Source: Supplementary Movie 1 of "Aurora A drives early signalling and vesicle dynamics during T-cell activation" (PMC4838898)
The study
Aurora A is known for its role at centrosomes and spindle microtubules in mitosis. The authors ask whether it has any function when T cells are activated through their antigen receptor, using an inhibitor and gene deletion.

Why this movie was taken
It compares microtubule growth in Jurkat-derived human T cells (CH7C17 in the text) with and without Aurora A inhibition. The cells express EB3-GFP (shown in grey), which binds growing microtubule plus ends and is also found in the matrix around the centrosome. They settled on glass coated with stimulating anti-CD3/CD28 antibodies, which induces a contact resembling an immunological synapse. Left panel: DMSO (vehicle). Right panel: MLN8237 (Aurora A inhibitor), given before imaging (30 min in the text) and kept in the medium. Confocal XYZ stacks, apparently shown as maximal projections, were taken every 1.2 s; the printed clock runs from 0 to 120 s. Only fluorescence is visible in the frames supplied. No scale bar is shown.

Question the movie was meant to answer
Does inhibiting Aurora A alter microtubule growth in T cells on a stimulating surface, and if so how?

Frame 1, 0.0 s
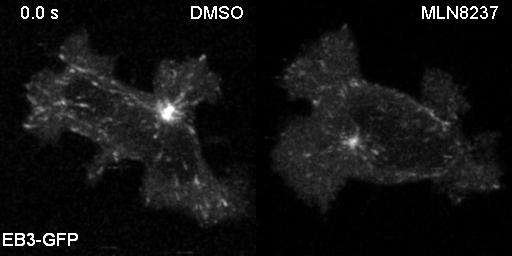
Both T cells have already spread on the activating antibodies, extending broad lobes around a thicker body where the dark, EB3-poor region is probably the nucleus. In T cells generally, receptor engagement draws the centrosome toward the contact, and microtubules growing from it guide vesicles carrying receptors and signalling proteins. EB3 binds the freshly added, GTP-like tubulin at a growing plus end and leaves as that lattice matures, so each comet marks a microtubule that is polymerising, and faster growth tends to lengthen it. In mitosis, Aurora A helps centrosomes gather nucleating material; the experiment asks whether these activated interphase cells also need its activity to grow microtubules.

The vehicle cell has a strongly EB3-rich centrosome with an aster radiating from it, and distinct elongated comets lie along the cell margins and out in the lobes, so many microtubules appear to be growing far from their origin. The inhibited cell keeps a centrosomal focus with short rays, but the focus is smaller and dimmer. Away from it, that cell carries roughly as many comets as the vehicle cell once its lower EB3 level is allowed for (a little over 100 each), only fewer bright ones. Microtubules are therefore still growing throughout it, and the obvious contrast is around the centrosome. Treatment preceded imaging, so there is no pre-drug baseline, reporter expression differs between these two cells, and growth speed and direction need later frames.

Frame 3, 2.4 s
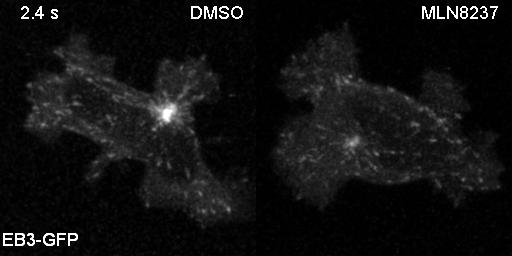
Microtubule tips are turning over within seconds in both cells, while the cells and their centrosomes hold still. In the vehicle cell the margin and lobe comets of the last note have shifted, faded or been replaced, but the aster stays dense, with short EB3 rays on most sides. That fits continuing outgrowth from a stable organising centre. In Jurkat T cells microtubules polymerise at about 0.3 µm per second [PMC7817182], so a comet would move only about its own length here, and individual comets cannot yet be followed by eye well enough to compare speeds.

The inhibited cell shows many discrete comets, some in rows across the probable nuclear region, others in the large lobe beside the centrosome and near the far edge. Polymerisation clearly continues without full Aurora A activity, at sites all over the cell. Its centrosomal focus remains weaker and its comets somewhat dimmer, which its lower EB3 level may explain; any defect would have to lie in where tips start, how fast they grow or how long they last.

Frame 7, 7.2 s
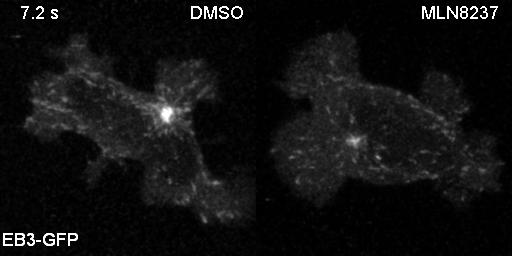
In the vehicle cell, growing microtubules keep feeding outward from a centrosome that stays put. EB3 streaks cross the neighbouring lobe, and one elongated comet on the far side of the body appears to creep away from the centrosome toward the lower lobe over several seconds. EB3 also persists along the adjoining margin, which probably serves as a track for successive tips running into that lobe, and parallel streaks line the lobe at the opposite end. With the aster dense throughout, repeated nucleation at the centrosome is the simplest explanation, though anchored microtubules that shrink and regrow would look similar.

The inhibited cell also keeps polymerising: comets continue along the far margin, beneath the probable nucleus and in the large lobe, while the upper lobe now holds fewer distinct ones. Its centrosome carries only sparse, short rays. The contrast is therefore clearest in how much EB3 surrounds the centrosome. That could mean fewer tips leaving, but also less EB3-rich matrix, lower reporter level, or tips that clear the area faster.

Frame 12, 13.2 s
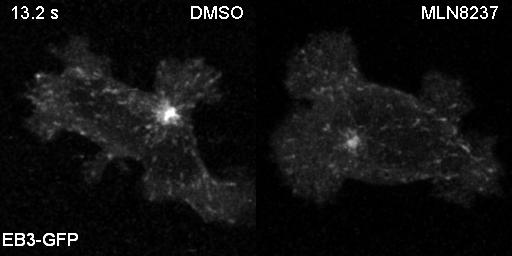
Microtubules in the vehicle cell keep growing out of the centrosome in overlapping sets. On the side facing the body and lower lobe, the aster's short rays form a fan by about 10 s, and its outer ends then separate into individual comets, as expected when tips polymerise away from their origin. The focus stays strongly EB3-rich, so new growth probably starts there as older tips leave; its core is too bright to show whether the two centrioles are resolved. Comets also keep reaching the neighbouring and far lobes.

The inhibited centrosome is not silent: a few rays extend from it toward the body at about 10 s, but they remain sparse. Comets thin out in the large lobe beside it while persisting at the opposite end of the cell. Plus-end growth therefore continues, and the visible difference still lies mainly in the EB3 crowded around the centrosome. Reduced nucleation could explain this, but so could less EB3 binding or lower reporter expression.

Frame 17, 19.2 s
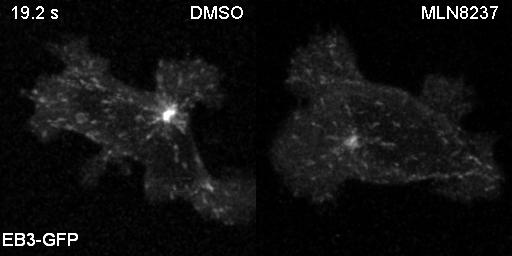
The inhibited cell now shows that its centrosome launches microtubules that keep growing. From about 15 s, longer EB3 rays extend from it toward the adjacent lobe and across the probable nuclear region, and by 19.2 s some lie as separate comets beyond the focus. Its rays remain fewer and dimmer than those packed around the vehicle centrosome, but their number varies over seconds. EB3 also lines up along the lower margin toward the far tip, probably because several tips follow the curved cortex or a shared bundle.

In the vehicle cell, the body-side fan disperses by about 17 s while the aster stays dense, consistent with departing tips being replaced. Comets line up one behind another from the centrosome toward the lower lobe, suggesting successive growth along a similar path. Growth rates still cannot be compared reliably by eye.

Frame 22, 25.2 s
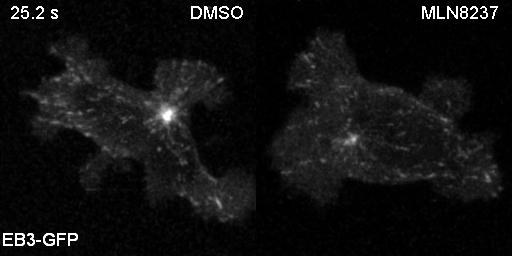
The vehicle cell's microtubules are growing from the centrosome into its lobes in successive groups. Between the centrosome and lower lobe, two comets run side by side at about 20-22 s, then give way to others nearer the centrosome, so that path is being reused. By 25.2 s EB3 streaks fan through the neighbouring lobe to its edge, and a long comet lies in the lower lobe, probably a tip growing steadily. The aster stays dense as tips leave.

In the inhibited cell, the nearly continuous EB3 line along the lower margin breaks into separate comets while the far tip fills with them. This favours several tips following the cortex over a steadily labelled bundle. Comets also become more distinct in the upper lobe, and those launched earlier travel on across the probable nuclear region. Growth therefore remains active away from the centrosome without full Aurora A activity, while the centrosome itself still carries fewer, dimmer rays.

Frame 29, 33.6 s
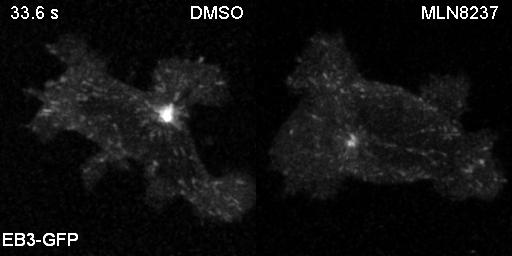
Microtubules in the vehicle cell are reaching the cell edge while the centrosome sends out replacements. The long comet in the lower lobe moves outward, stretching to the lobe's margin by about 29 s, and is gone by 31 s. EB3 leaves a tip that stops growing, so this microtubule probably paused or began shrinking at the cortex, although EB3 alone cannot tell which, and a tip leaving the imaged depth would look similar. Short comets lie side by side between the centrosome and that lobe at 32-34 s, and the aster stays dense.

The inhibited centrosome makes a two-sided release at 30-31 s: a column of EB3 rises from it along the edge of the probable nucleus toward the upper lobe, while a bright comet leaves on the opposite side, and the focus then tightens again. Growing tips also line up across the probable nuclear region, forming a dotted track from near the centrosome toward the far lobe by 33.6 s. They probably follow shared paths over or under the nucleus, so long-range growth persists. The lower-margin row fades and the large lobe beside the centrosome holds few comets. Pericentrosomal EB3 stays well below the vehicle cell's.

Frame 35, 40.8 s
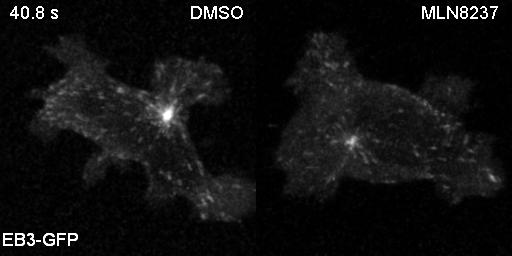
The inhibited centrosome now releases a visible burst of growing microtubules. Its rays multiply on the side facing the lower body from about 36 s, spread into a fan by 38.4 s and lengthen at 39.6 s, with some tips separating from the focus by 40.8 s. This is about as strong as its release at 15-16 s but concentrated in one sector, so it stands out more. Without full Aurora A activity, then, nucleation or regrowth at the centrosome still occurs. Long EB3 streaks also cross the upper lobe at 36-37 s before fading, probably tips following one another along a curved path, while the dotted nuclear track breaks up.

In the vehicle cell, EB3 around the centrosome remains denser. A line of comets runs into the neighbouring lobe by 38.4 s, and others follow the margin toward the lower lobe, where tips gather at its base while its outer part stays mostly diffuse. The difference looks like one of amount rather than of presence or absence, still with unequal reporter expression possible.

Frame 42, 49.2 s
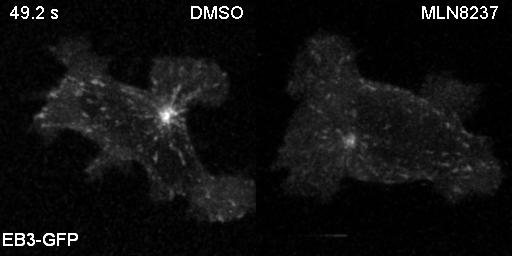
The vehicle cell's centrosome launches a new set of microtubules into the neighbouring lobe before earlier ones have finished growing. Thick EB3 rays lengthen toward that lobe from about 46 s and reach its base by 49.2 s, while the body-side fan loosens and slender comets move away from it toward the lower margin. Other tips reach the edge of the lower lobe by about 46 s, and at 48 s a streak lies along that edge, perhaps a tip bending along the cortex.

In the inhibited cell, the burst is not sustained. Its longest ray stretches toward the lower margin at 42 s, comets separate along that path by 43 s, and from about 45 s the focus has only faint, short rays. Peripheral tips persist at the far end but dim in the upper lobe. A true pulse of nucleation would look like this, but so would random departures from an aster sparse enough for single groups to be seen; similar ups and downs could hide in the vehicle cell's overlapping rays. Both foci look dimmer by 49.2 s, so bleaching or a small focus change may contribute.

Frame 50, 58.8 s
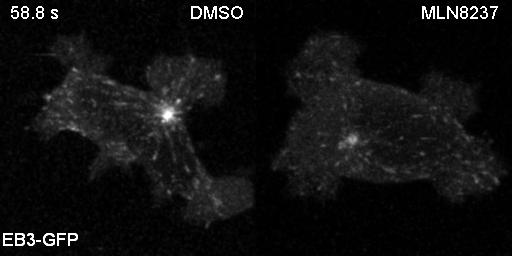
The vehicle cell's centrosome completes another round of outgrowth. The rays aimed at the neighbouring lobe lengthen across it by about 53-55 s, then break into shorter comets, with EB3 spots near the lobe's edge. On the lower side, a compact cluster of short rays at 54 s becomes separate fingers at 55 s and elongated comets farther out by 57.6 s. That sequence is what tips polymerising outward from a shared origin should produce. More comets line the upper margin toward the far end, and EB3 streaks enter the base of the lower lobe. The focus brightens again, so bleaching alone does not explain its earlier dimming.

The inhibited cell still grows microtubules: comets dot the large lobe, form a short row from the centrosome toward the upper lobe at 53-55 s, then collect at the far tip. Its focus loosens after 57 s as EB3 just around it rises and rays point toward the lower body, another release. It remains smaller than the vehicle cell's dense, overlapping rounds.

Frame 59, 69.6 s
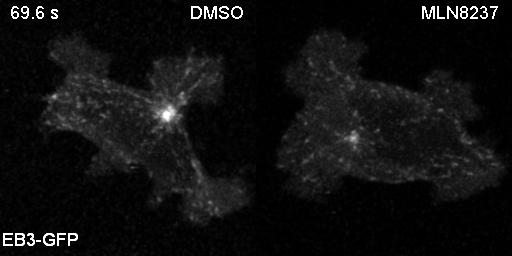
The vehicle cell's centrosome redirects its most conspicuous output from the lower body toward the neighbouring lobe. The earlier body-side comets move outward and thin out by about 62-65 s, while a thick EB3 projection builds on the lobe-facing side, looks like a separate blob at 67 s, and gives way to slender streaks fanning across that lobe by 69.6 s. A crowd of tips growing together and then spreading apart would explain this, but the projection hardly advances until the end, so a piece of EB3-rich pericentrosomal matrix could contribute. EB3 stays aligned along the margin toward the lower lobe, so that path remains in use.

The inhibited centrosome makes another release: fine rays surround it at about 65 s, one side lengthens by 67 s, and only short rays remain at 69.6 s. Comets also form an arc across the probable nuclear region at 62 s and parallel rows at the far end later. Without full Aurora A activity the centrosome thus keeps sending tips out, with less EB3 crowded around it than in the vehicle cell and not confined to one side.

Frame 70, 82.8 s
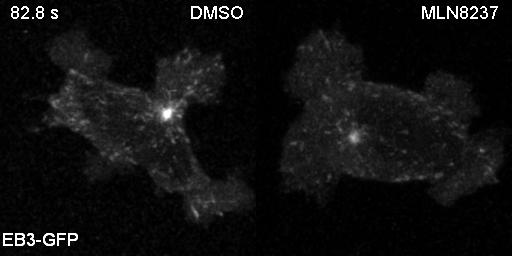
The vehicle cell sends one set of microtubules across the neighbouring lobe while its centrosome prepares another toward the body. The streaks leaving the centrosome at 70-72 s break up into separate comets within the lobe by 77-78 s, and by 82.8 s short comets are scattered out to its edge. The thick projection beside the focus has dispersed, which favours crowded tips over the matrix fragment I suggested. A body-side fan is prominent at 77-78 s and loosens into distinct comets by 82.8 s, while long comets reach the lower lobe's edge, probably after following the adjoining margin.

The inhibited centrosome also releases tips in several directions: rays surround it at 72 s, a long streak runs from it along the edge of the probable nucleus toward the upper margin at 73-74 s, a few rays point toward the lower body at 78 s, and well-separated comets dot the probable nuclear region by 80.4 s. The focus then keeps only a faint halo of short rays. Across the rest of the cell, comets are about as numerous as in the vehicle cell, though fewer are bright, so growth elsewhere has not been lost.

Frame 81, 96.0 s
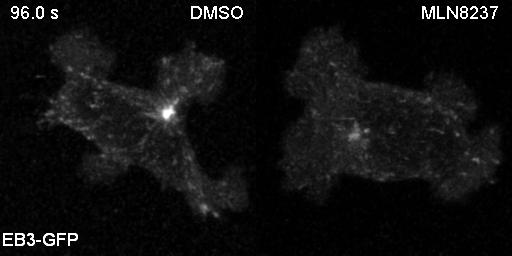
The inhibited cell's centrosome makes one of its clearest releases so far. Rays surround the focus at 85.2 s, and elongated comets stand apart from it in the probable nuclear region at 87.6 s and slightly farther out at 88.8 s. A thin ray toward the lower body follows at 91 s. By 96 s the core has dimmed but EB3 just outside it has risen, as comets leave on the nuclear side, so a further release is under way. Once launched, these tips evidently can elongate, which argues against a block in growth.

The vehicle centrosome keeps several directions active at once. Its body-side rays at 85.2 s become rows of separate comets by 87.6 s, while a thick ray lengthens into the neighbouring lobe until 93.6 s, then shortens to a stub, probably as its leading tips disperse or stop. EB3 remains aligned along the margin and gathers at the lower lobe's tip by 96 s, suggesting that tips following this path converge there. Comets blur in both cells, so bleaching or defocus may hide some.

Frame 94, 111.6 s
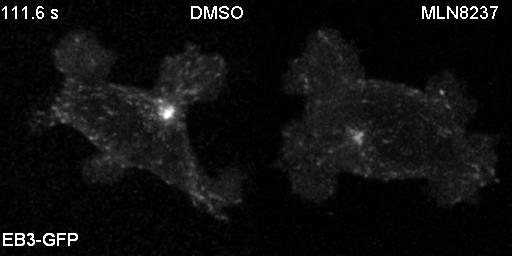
The vehicle cell's centrosome goes through another full cycle of outgrowth while the inhibited one is quieter. In the vehicle cell, the stub facing the neighbouring lobe lengthens again from 98.4 to 103.2 s, then gives way to fine streaks fanning across that lobe by 109.2 s. On the body side, comets line up away from the focus at 101-103 s, short rays surround it at 107-109 s, and separate comets stand beyond it by 111.6 s. Tips also run along the margin into the lower lobe and spread at its end.

The inhibited centrosome shows one ray toward the upper margin at 98.4 s, then a compact focus with few rays until short ones reappear at 111.6 s. Comets nevertheless persist along the lower margin and at the far tip, and tips still cross the zone around the centrosome at a reduced rate. Peripheral growth does not need a conspicuous simultaneous release: those tips were probably launched earlier, are regrowing from existing microtubules, or started away from the centrosome. Comets are distinct again in both cells, so the blur at 96 s was more likely defocus than bleaching.

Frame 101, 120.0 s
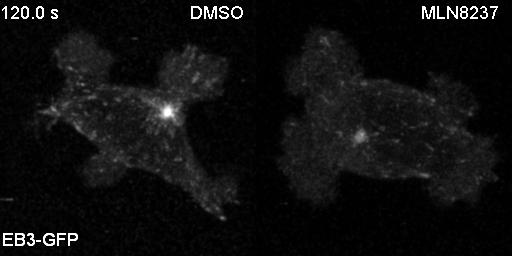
The vehicle cell's centrosome ends the movie as it began, renewing its aster while earlier tips finish growing in the lobes. Streaks fan into the neighbouring lobe at 114-115 s and become scattered comets there. From 117.6 s a fresh halo of short rays surrounds the focus, densest toward the body. Elsewhere, tips converge on the cell's pointed far end and on the tip of the lower lobe, where the narrowing cortex probably funnels them together. This cell has drawn in its lobes since the start, losing about an eighth of its spread area, while the inhibited cell has not shrunk.

The inhibited centrosome makes another brief release: a few rays project at 113-115 s, with elongated comets across the probable nuclear region at 114 s, before the focus becomes compact. Growing tips then form a broken row from near the centrosome toward the far lobes by 120 s, and a streak lies along the lower margin. The centrosome itself has edged a few per cent of the cell's length toward the middle of the cell.

Over two minutes, inhibition leaves growth and long-range paths intact with much less EB3 around the centrosome. Followed from frame to frame, its tips advance no more slowly than the vehicle cell's (about a quarter farther per second if both panels share a scale), but fewer of them, about three quarters against nine tenths, head away from the centrosome. Reduced nucleation or less EB3-rich matrix could thin the aster, and so could tips that leave it faster; expression differences between these two cells remain unresolved.

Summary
Both activated T cells grow microtubules from a centrosome into lobes spread on the antibodies. EB3 marks only tips that are polymerising, so each comet is one growth event, and the EB3-rich focus combines crowded young tips with centrosomal matrix. In the vehicle cell, overlapping sets of tips leave a dense aster throughout: a body-side fan disperses at 13-17 s, rays cross the neighbouring lobe by 53-55 s, and further rounds follow at 77-83, 98-109 and 114-120 s. Tips repeatedly follow the margin into the lower lobe; one long comet reached its edge at about 29 s and vanished by 31 s, as expected when growth stops. The inhibited centrosome is dimmer, with roughly a third of the surplus EB3 around it, but it sends out tips throughout, most visibly at 15-19, 30-31, 36-43, 57, 72-74, 85-89, 96 and 113-115 s. Its tips elongate, cross the probable nuclear region and persist at the far end. The vehicle cell loses about an eighth of its spread area in two minutes; the inhibited cell does not shrink.

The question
The movie answers partly. Without full Aurora A activity, microtubules still grow, and the clear difference is a thinner, dimmer aster. A lower output of tips is not established: comets per cell are about equal once each cell's EB3 level is allowed for, and similar numbers cross a ring outside the crowded zone, although crowding makes the vehicle count a minimum. Slower growth is not seen: inhibited tips advance about a quarter farther per second, if both panels share a scale. About nine tenths of followed tips head away from the vehicle centrosome, against three quarters in the inhibited cell. Reduced nucleation therefore remains possible but unproven. The paper's other recordings warn against generalising: in the scaled TIRF pair, the inhibited cell has fewer trajectories, and a rough tracking makes its tips slower (about 0.13 against 0.23 µm per second), whereas in the wild-type and knockout movie the focus stands out from the cytoplasm about equally in all four cells. One cell per condition, unequal expression and no pre-drug baseline prevent a firm causal conclusion.

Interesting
1. The aster is thin in the inhibited cell although comets elsewhere are as numerous. Its tips may start less often at the centrosome, its matrix may bind less EB3, or its tips may leave sooner: within the aster they advance about 1.5 times faster than the vehicle cell's, so each would linger less. Moderate confidence in the observation, low in the cause; label γ-tubulin, count comets leaving many centrosomes, and wash out the drug.

2. More tips in the inhibited cell grow in directions other than away from the centrosome. Some may start elsewhere: in other interphase cells, losing the centrosomal protein Cep192 cuts centrosomal comets about threefold while nucleation from sites such as the Golgi rises [PMC4074188]. But its lobes and curved margins also bend paths. Low to moderate confidence; image EB3 with Golgi markers, and ablate the centrosome.

3. The vehicle cell's lower lobe and far end narrow to points by 120.0 s, with tips gathered there, while the inhibited cell's lobes stay broad. Microtubules might influence lobe retraction, or the narrowing cortex may merely funnel tips. Low confidence that the drug matters; track lobe area with an actin marker in many cells, adding low-dose nocodazole or a myosin inhibitor.

